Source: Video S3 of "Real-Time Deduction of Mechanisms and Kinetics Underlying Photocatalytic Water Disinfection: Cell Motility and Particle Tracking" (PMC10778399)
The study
The authors expose E. coli in water to UV-A light and titanium dioxide (TiO2) nanowires, and use microscopy, particle tracking and plating to examine cell movement, cell survival and how cells and nanowires interact.

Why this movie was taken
It is the "before" recording of the "clear control", in which cells get UV-A light but no nanowires; here the UV-A exposure has not yet been given. Wild-type E. coli (AW405, a K-12 derivative), washed and suspended in deionized water at room temperature, are filmed by phase microscopy (10× objective, CCD camera). One greyscale panel, no fluorescent marker. In tracking, cells averaging under 6 µm/s were treated as undergoing only Brownian motion. Whether this was filmed in the culture dish or a tunnel slide is not stated. 150 frames; frame interval not stated. Scale bar 10 µm.

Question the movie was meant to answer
How do the cells behave before UV-A exposure without nanowires: do they move, how many of them, and in what way?

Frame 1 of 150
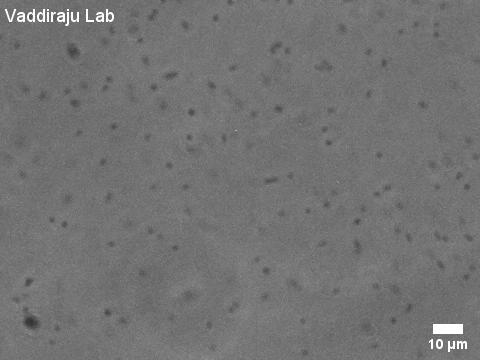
These are wild-type E. coli, rods a couple of micrometres long that normally swim with several helical flagella. Each flagellum is turned by a rotary motor in the cell envelope, powered by protons flowing inward across the inner membrane. In other work, counterclockwise rotation bundles the filaments and drives a run, while clockwise switching by one or more motors loosens the bundle and makes the cell tumble and reorient. In deionized water the cells have almost no external fuel, so swimming probably depends on respiration of internal reserves. Motility therefore gives a live readout of membrane energization, and this recording sets the baseline before UV-A, which can damage respiration and, with it, the proton supply.

At this moment roughly a hundred or more cells are dispersed, mostly singly, without extensive clumping. Phase contrast shows crisp dark cells alongside faint, blurred ones, so the population probably occupies several depths. Some cells appear as short rods and others as dots, as expected if they point in different directions; one rod about 5 µm long may be nearing division or be two cells end to end. A few close pairs and two larger dark bodies could be aggregates or debris. A single frame cannot separate swimmers from cells that only diffuse or are stuck.

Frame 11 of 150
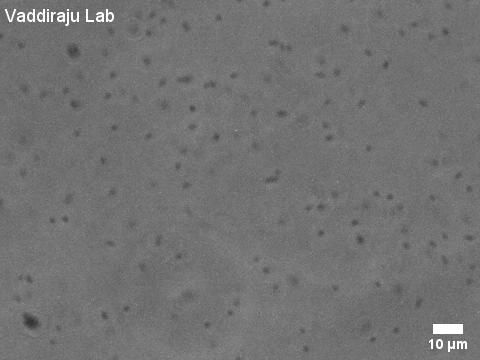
A substantial minority of the cells are swimming. About a third travel in nearly straight lines, typically about 3 µm and at most 5-6 µm since the first frame, while the rest shift by well under 1 µm and only jostle. Swimmers head in every direction past cells that hardly move, so bulk flow cannot explain them, and passive wandering would not hold such straight courses. Flagellar propulsion can. Each of these cells must still have an inward proton flow at its motors, although there is almost no fuel outside.

One long-bodied swimmer advances steadily by more than 5 µm. A small one covers about 4.5 µm and comes up against a long rod that stays in place. A close group opens as two of its members swim off in different directions. Without the frame interval, these distances cannot be compared directly with the 6 µm/s threshold. The two large dark bodies stay put, probably attached or settled.

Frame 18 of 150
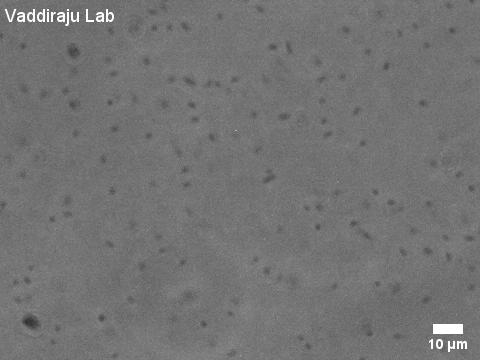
The swimmers keep their headings, so their movement persists rather than wandering. About a third of the cells again advance by 2-3 µm in straight lines; one coming diagonally through the field has covered about 6 µm since the movie began without turning. Their neighbours mostly shift by less than half a micrometre. Such persistence over step after step is what a working flagellar bundle gives, whereas thermal motion changes direction at random.

The small swimmer that met the long rod continues across it, first at one end and then beside its middle. The angle between the two bodies opens and their joint outline becomes V-shaped because one cell is passing the other, probably slightly above or below. This is neither a pair dividing nor a flexible junction. Some compact cells become rods and back, as expected when a body tips between end-on and flat; diffusing and swimming cells can both do that.

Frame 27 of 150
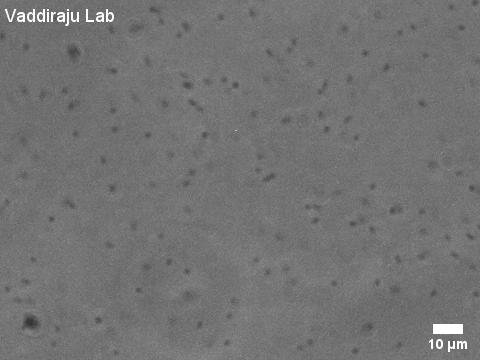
Swimming cells now pass close by resting ones and by each other. The small swimmer leaves the long rod on the course it had before they touched, moving 4 µm away while the rod hardly shifts. It was neither stuck nor an unfinished daughter. Elsewhere two cells approach from about 7 to 3 µm apart because they are swimming towards each other, and another swimmer comes nearly end to end with a cell that barely moves.

About a third of the cells advance like this, by 2.5-4 µm in differing directions, and the rest shift by roughly half a micrometre. The rod is among the slow ones. A body about 5 µm long diffuses and turns more slowly than a short cell, so a surface hold is possible but not required. Low ionic strength should lengthen the range of electrostatic repulsion between the negatively charged envelopes, which may help passing cells not to stick.

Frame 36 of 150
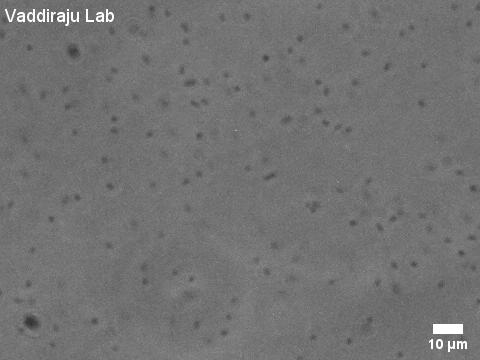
Swimmers pass one another without joining. The two that were heading towards each other meet, and for a few frames their bodies look like one long rod that swings through about a right angle. They then separate to about 4 µm, each apparently continuing in its own direction. No division is needed, and washed cells in deionized water would have little to grow on.

Elsewhere a swimmer travels 3.5 µm into a pair of cells that barely move, so three bodies now lie within about 2 µm. Whether it touches them or crosses at another depth cannot be judged yet. Other swimmers cover 3-4 µm in straight lines, including the small cell now about 8 µm beyond the long rod. Roughly two thirds of the cells only jostle. One of the slower ones turns from oblique to level and then tips end-on, as thermal rotation or a feebly working motor could make it do. The long rod keeps its place.

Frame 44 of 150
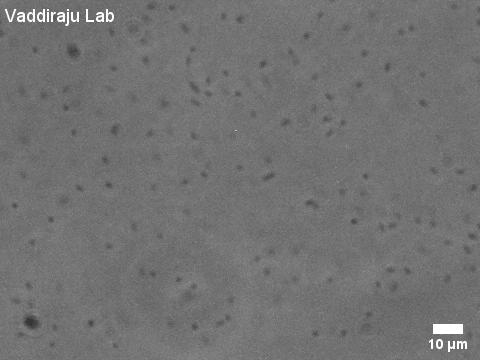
Straight swimming continues in roughly a third of the cells, and it rearranges groups that contain resting cells. In a row of four, two swimmers move 3-4 µm on crossing courses while the other two shift little, so the row breaks up. That is independent propulsion, because a current would have carried all four. Two further swimmers travel 3-4 µm towards each other and are now about 4 µm apart. A slower one closes on a nearly stationary neighbour until the two form one elongated image.

The three-cell group changes from a three-lobed to a compact and then a bent outline. It could be loosely attached, but a swimmer sliding across two resting cells would give the same sequence. One rod swings one way, back, and past its starting angle. Thermal torque can do that, and so can the wobble of a body whose flagellar bundle is turning. The long rod barely shifts or turns.

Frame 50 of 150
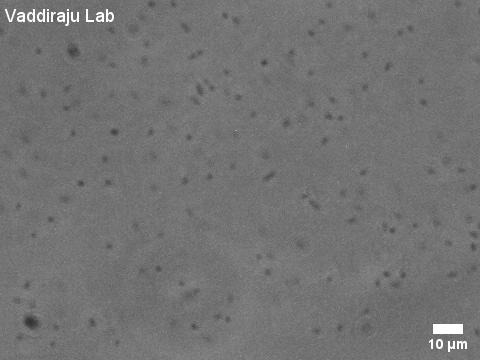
The three-cell group opens because the swimmer that entered it comes out on the other side. A small cell emerges about 4.5 µm from the oblique rod left behind, on nearly the heading the incoming swimmer had and about where its earlier pace would have brought it. The group was therefore probably a crossing, with the swimmer passing over or under two resting cells, and not an aggregate that fell apart.

The two swimmers that were approaching each other have now met. They lie under 3 µm apart, and the line between them swings as they draw alongside. Another small swimmer moves in beside a tilted rod. The swimmer from the former row of four continues for 3 µm, leaving its neighbours behind. Each course is straight and separate, which thermal wandering would not sustain. The long rod still holds its position, and its angle changes only slightly.

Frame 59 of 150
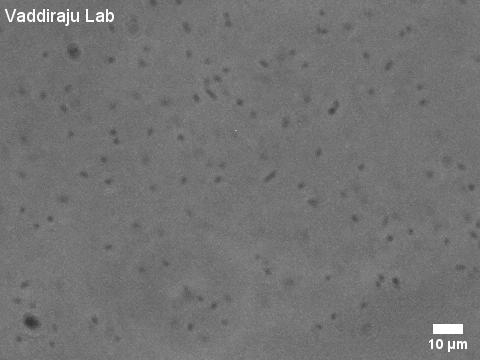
Encounters again come from swimmers reaching other cells. A swimmer closes on a slower neighbour until the two touch, and a second swimmer arrives from another side, so the trio folds into one body about 5 µm long. Contact and overlap in depth still look alike. The two that met head-on have already parted to nearly 7 µm, so they did not stick.

A long-bodied cell in the crowded group advances more than 4 µm while its axis swings from steep to level and partly back. Progress with a swinging body suggests propulsion: a turning flagellar bundle makes the body counter-rotate and wobble, and a misaligned bundle exaggerates this. Thermal torque adds to it. The small cell that crossed the three-cell group swims on, now almost 7 µm from its rod. About a third of the cells move like this and the rest hardly shift. The long rod stays put but is a little steeper.

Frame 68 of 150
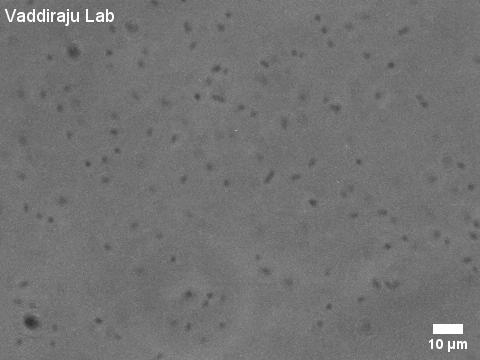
The trio loosens as a swimmer leaves it. A small cell stands out and ends more than 4 µm from the remaining dark body, on the course of the swimmer that had come in earlier, so that cell probably passed through without attaching. In the crowded group, two swimmers converge from nearly 7 µm and overlap in one elongated image.

The long-bodied cell there moves another 3 µm while its axis steepens and then swings back to nearly level, again combining forward progress with a wobbling body. Three small swimmers elsewhere cover 3.5-4.5 µm each in straight lines, one of them still on the heading it had before it crossed the long rod. Such constancy points to steady counterclockwise motor rotation with few switches.

The long rod keeps its place but ends 10-15° steeper, so any attachment is not rigid along its body. Slow free rotation of a long cell would look the same.

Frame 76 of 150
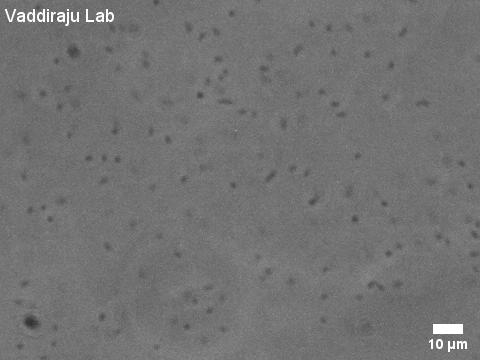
Swimmers keep passing through groups and coming out again. Beside the long rod, two small cells pass each other in opposite directions, each covering 3-4 µm; both are on long straight courses, so this is propulsion and neither flow nor chance drift. In the crowded group the two that had overlapped separate, one continuing upward through the crowd and the other diagonally away.

The dark body left by the trio lengthens, bends and resolves into two cells about 4 µm apart. One moves off on roughly the heading of the second swimmer that had joined it, so the whole trio was probably a set of crossings. The long-bodied cell advances only about 2 µm while it steepens and swings back to level.

Roughly two thirds of the cells still shift by about half a micrometre or less. Those may lack flagella, a proton motive force, or freedom from the surface. The long rod stays put and swings back by about 5°.

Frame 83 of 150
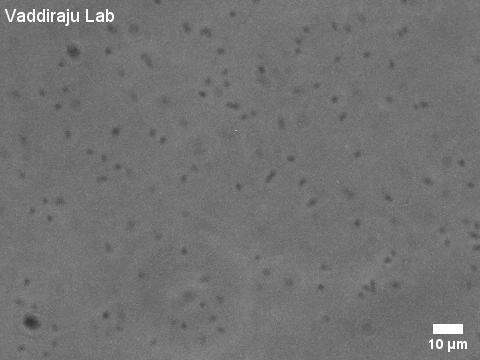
The two swimmers that passed each other beside the long rod now draw apart, from about 5 to 8.5 µm, each moving a little over 3 µm on an unchanged course. The rod between them holds its position and nearly its angle, so their wakes do not carry it along visibly. In the crowd, the two that had overlapped likewise continue in opposite directions, and their gap grows from about 6 to 11 µm.

The long-bodied cell there advances more than 3 µm. Its axis dips through roughly 40° and returns to nearly level, while its course bends much less. A body that swings this far and yet keeps going is more likely wobbling about a working bundle than being turned by thermal torque alone.

About a third of the cells are swimming and the remainder jostle in place. No large clump accumulates, because crossings end as quickly as they begin.

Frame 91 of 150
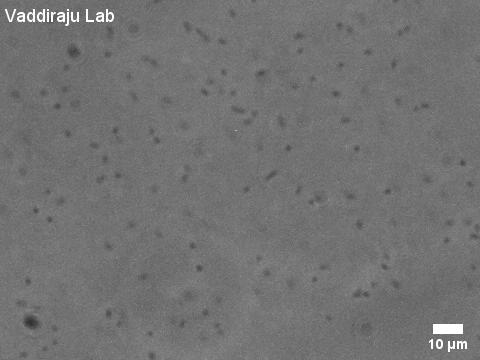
Several swimmers continue on straight courses of 3-4 µm. One small cell leaves the crowd diagonally and covers almost 4 µm, too steadily for thermal wandering. The two that passed beside the long rod are now about 14 µm apart, still heading in opposite directions.

By contrast, the long-bodied swimmer nearly halts. It shifts by only 1-2 µm while its axis tilts to about 45° and swings most of the way back. A loosened bundle, a brief tumble or contact with nearby cells could stop progress while rotation continues; thermal torque would also turn a stalled cell.

Below the long rod, an oblique body lengthens and resolves into a small cell and a broader, blurred one about 2.5 µm apart. Neither moves away, so these look like slow cells overlapping in depth or loosely touching. The long rod keeps its place but swings about 15° toward horizontal.

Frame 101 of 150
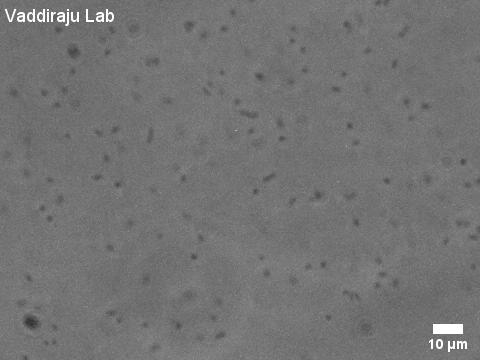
Swimming remains straight and persistent in about a third of the cells. Two of them move 4 µm each in opposite directions on either side of the long rod, which itself shifts by less than 1 µm. One of these changes from a compact dot to an oblique rod and back as it advances, so its body tips or wobbles around the swimming direction and need not be rolling passively.

The long-bodied cell in the central crowd moves forward again by roughly 3 µm and comes up beside a small cell that had hardly moved, making a level body about 6 µm long. They may be touching or at different depths. Its stop and restart fit a pause in bundle-driven swimming, although an obstruction by neighbours is possible.

The long rod turns another 10° or so toward horizontal without leaving its place.

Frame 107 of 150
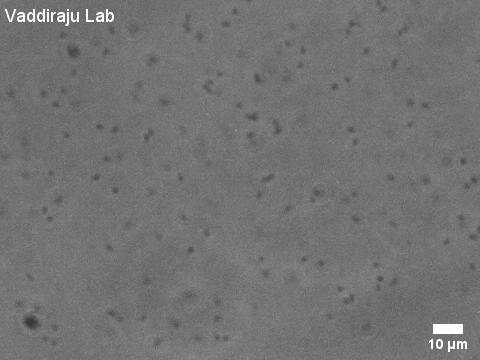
Two swimmers run into slow cells in the centre of the field. The level body about 6 µm long turns oblique, bends into a V and compacts to two lobes. A single stiff *E. coli* rod would not fold like this, and the body formed when the long-bodied swimmer came alongside a small cell, so the outline is changing as one passes the other. Just next to it, the small swimmer coming from the long rod travels 3 µm and closes from about 5 µm to under 3 µm on another nearly stationary cell.

Other swimmers keep their courses, including the one heading the opposite way below the long rod, which covers a further 2.5-3 µm. Most remaining cells move by less than half a micrometre over the same frames. The long rod barely moves while a slow swimmer glides nearly 2 µm beneath it.

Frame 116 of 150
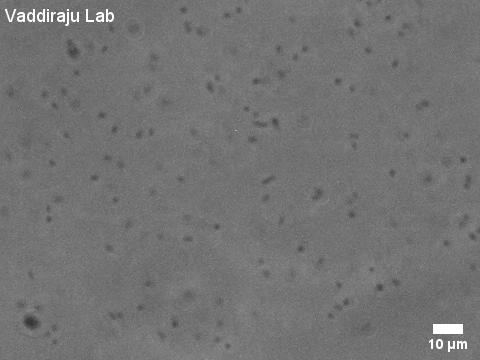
The folded body in the centre opens into a small cell that stays behind and a nearly level rod about 3 µm away. The rod is probably the long-bodied swimmer, continuing diagonally past a resting cell. Next to it, the small swimmer now lies across the other resting cell, and together they make one dark, nearly upright body.

Across the field, about a third of the cells advance by 2.5-4.5 µm in straight lines. Below the long rod, two swimmers with different headings illustrate this: one moves 4.6 µm downward and the other 2.5 µm diagonally past it, so no shared flow carries them. The long rod tips and returns near its starting angle without leaving its place.

A small swimmer also travels almost 4 µm straight up to the smaller settled dark body and reaches its edge. Whether it will stick or pass over is not yet clear.

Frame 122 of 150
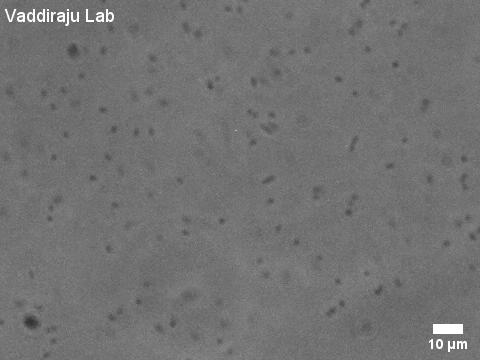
The small swimmer passes the resting cell it had overlapped. The compact upright body broadens and resolves into a crisp cell, which moves off by about 2.5 µm on its old heading, and a fainter one that stays. The rod beside them advances about 3 µm obliquely and comes up against the fainter cell, so one encounter ends as the next begins. Another swimmer, moving diagonally from the crowd, meets the small resting cell close by and forms a two-lobed body with it.

At the side of the field, two cells about 3 µm apart align into one straight, oblique image 5-6 µm long. End-to-end contact or depth overlap is likelier than growth.

The swimmer that reached the smaller dark body is no longer distinct. It may be crossing over that body, hidden by it, or attached. The long rod holds its place and angle.

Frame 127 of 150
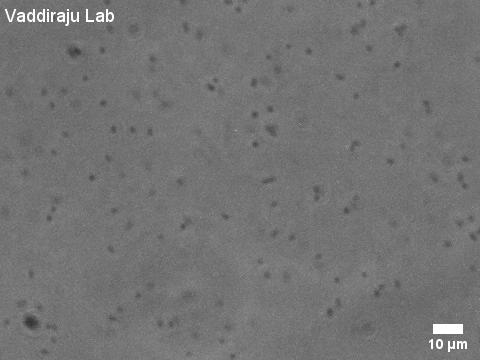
The rod in the centre now lies over the fainter resting cell. Their broad, oblique outline folds into a compact, steeper body, as it would if the rod were sliding across its neighbour. The crisp swimmer beside them continues away by nearly 2 µm in these few frames. The small two-lobed body contracts to a dot, so the diagonal swimmer that made the second lobe has probably moved on out of focus or is aligned with the resting cell in depth.

The straight body at the side of the field shortens and bends. A single stiff rod should not bend, so this is more likely an end-to-end pair seen at changing depth.

The smaller settled dark body widens toward a faint cell that had been beside it. Either that cell or the swimmer last seen entering the body could be responsible. The long rod flattens by about 10° in place.

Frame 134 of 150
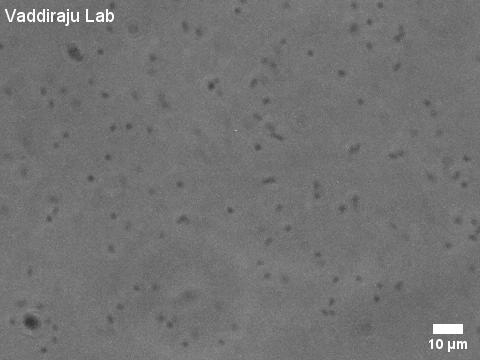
The rod is emerging on the far side of the resting cell. Over successive frames the compact body stretches obliquely to 6-7 µm, with the crisp rod leading and the blurred cell trailing behind it. Their different sharpness suggests two depths. The motion continues the rod's earlier diagonal course, so this is a crossing, slowed or not by contact.

About a third of the cells are still swimming. The small swimmer that left the centre earlier moves another 3 µm on its heading, and below the long rod one swimmer comes up while another comes across, closing to about 7.5 µm. Slower cells beside them shift by half a micrometre or so.

The smaller settled dark body lengthens obliquely on the side opposite the one where the swimmer entered. That cell is probably passing across, although a piece of a loose aggregate could look similar. The long rod keeps its place and is nearly level.

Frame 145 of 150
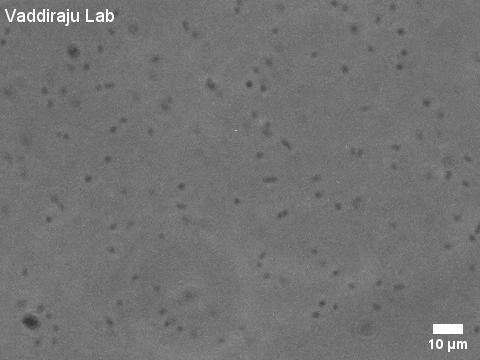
The rod leaves the blurred resting cell and swims off obliquely, ending about 8 µm from it. The two had touched at most lightly, or only overlapped in depth. A small swimmer reaches that resting cell from the crowd in the meantime, on the diagonal heading of the one that had met the other resting cell.

Below the long rod, the two swimmers approaching each other meet and form one oblique body. A two-lobed pair beside the long rod does the opposite, opening to 5-6 µm. Elsewhere swimmers cover 4-5 µm on straight courses while most cells stay within about half a micrometre of their starting points.

The smaller settled dark body becomes compact again, and a small cell leaves its far side, ending 6-7 µm from its centre. Its direction and distance fit the swimmer that came up earlier, which apparently crossed without sticking. The long rod levels by about 5° in place.

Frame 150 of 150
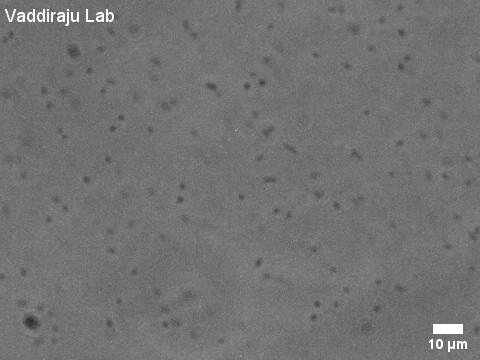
The two swimmers that met below the long rod pass each other. Their joint outline turns level and splits into two cells about 4 µm apart, each apparently keeping its direction. Above, the slender rod advances nearly 2 µm along its course while its axis steepens and swings back, as a wobbling swimmer would. The long rod holds its place.

Across the recording, about a third of the visible cells swim at any time, in long and mostly straight runs; the straightest covers 65 µm. The others diffuse, or hardly move. The pre-UV-A baseline is therefore a mixed population with many energized, motile cells. The slow cells offer a rough clock: if they diffuse at 0.2-0.5 µm²/s, as rods this size should, a frame lasts about 0.03-0.07 s and the typical swimmer makes 4-11 µm/s, around the study's 6 µm/s threshold. Lack of swimming does not show that the other cells are dead.

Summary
E. coli swims when proton-driven motors turn a bundle of flagella, so running reports an energized membrane and working flagella. Here washed cells in deionized water, not yet given UV-A, form a mixed population. About a third swim at any time, at typically 0.3 µm per frame on nearly straight courses in all directions; the others jostle, mostly shifting under 1 µm in ten frames. One swimmer crosses 65 µm by frame 147, and more than thirty cover over 20 µm while in view. The share stays steady throughout, with no net clumping. Many apparent meetings are crossings: a swimmer passes a long rod (frames 11-27), one goes through a three-cell group (frames 36-50), two pass each other beside the rod (frames 68-83), and others cross resting cells in the centre (frames 101-145). Incoming and outgoing headings match, so these cells did not stick. No frame interval is given, so times are frame numbers.

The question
The movie answers most of the question. The cells do move, in two ways. About a third swim persistently (35-40% of tracked bodies exceed 0.15 µm per frame and about 30% exceed 0.2), and the rest diffuse or hardly move. Swimmers with opposite headings pass cells that stay still (frames 68-83), so flow is not responsible. Runs are long and abrupt turns are rare. A strict motile fraction by the 6 µm/s rule still needs the frame interval. As a rough substitute, slow cells diffusing at an assumed 0.2-0.5 µm²/s would make a frame about 0.03-0.07 s, and typical swimmers 4-11 µm/s. That straddles the threshold, so its exact placement would change the count. Faint, out-of-focus cells and overlaps add further uncertainty.

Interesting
First, swimmers and non-swimmers share the same water. E. coli starved for a day actively maintains proton motive force [PMC8440630], so internal reserves could plausibly power the swimmers; the others may have lost flagella in washing, be poorly energized, or be held at a surface. That the two classes exist is clear; the cause is a guess. Flagellar staining with a membrane-potential dye, and a paralysed motA mutant as Brownian reference, would separate these.

Second, turns are scarce. In other work, runs last about 1 s between tumbles and reach about 20 µm/s [PMC3329434]. Here at most about ten turns sharper than 60° appeared in some 4,500 cell-frames of swimming, and some of those were crossings mistaken for turns. Low energy may favour smooth swimming, since the tumble signal needs ATP to phosphorylate CheY, but gentle tumbles could be missed. Timed high-speed tracking with and without an energy source would tell.

Third, the long rod stays within about 2 µm while pivoting from nearly level (frame 1) to steep (frame 83) and back (frame 150). A flexible surface tether is possible, but a long body diffusing freely would also move little, and several shorter cells are no more mobile. Longer recordings and mutants lacking flagella or pili could decide, which matters for later attachment to nanowires.

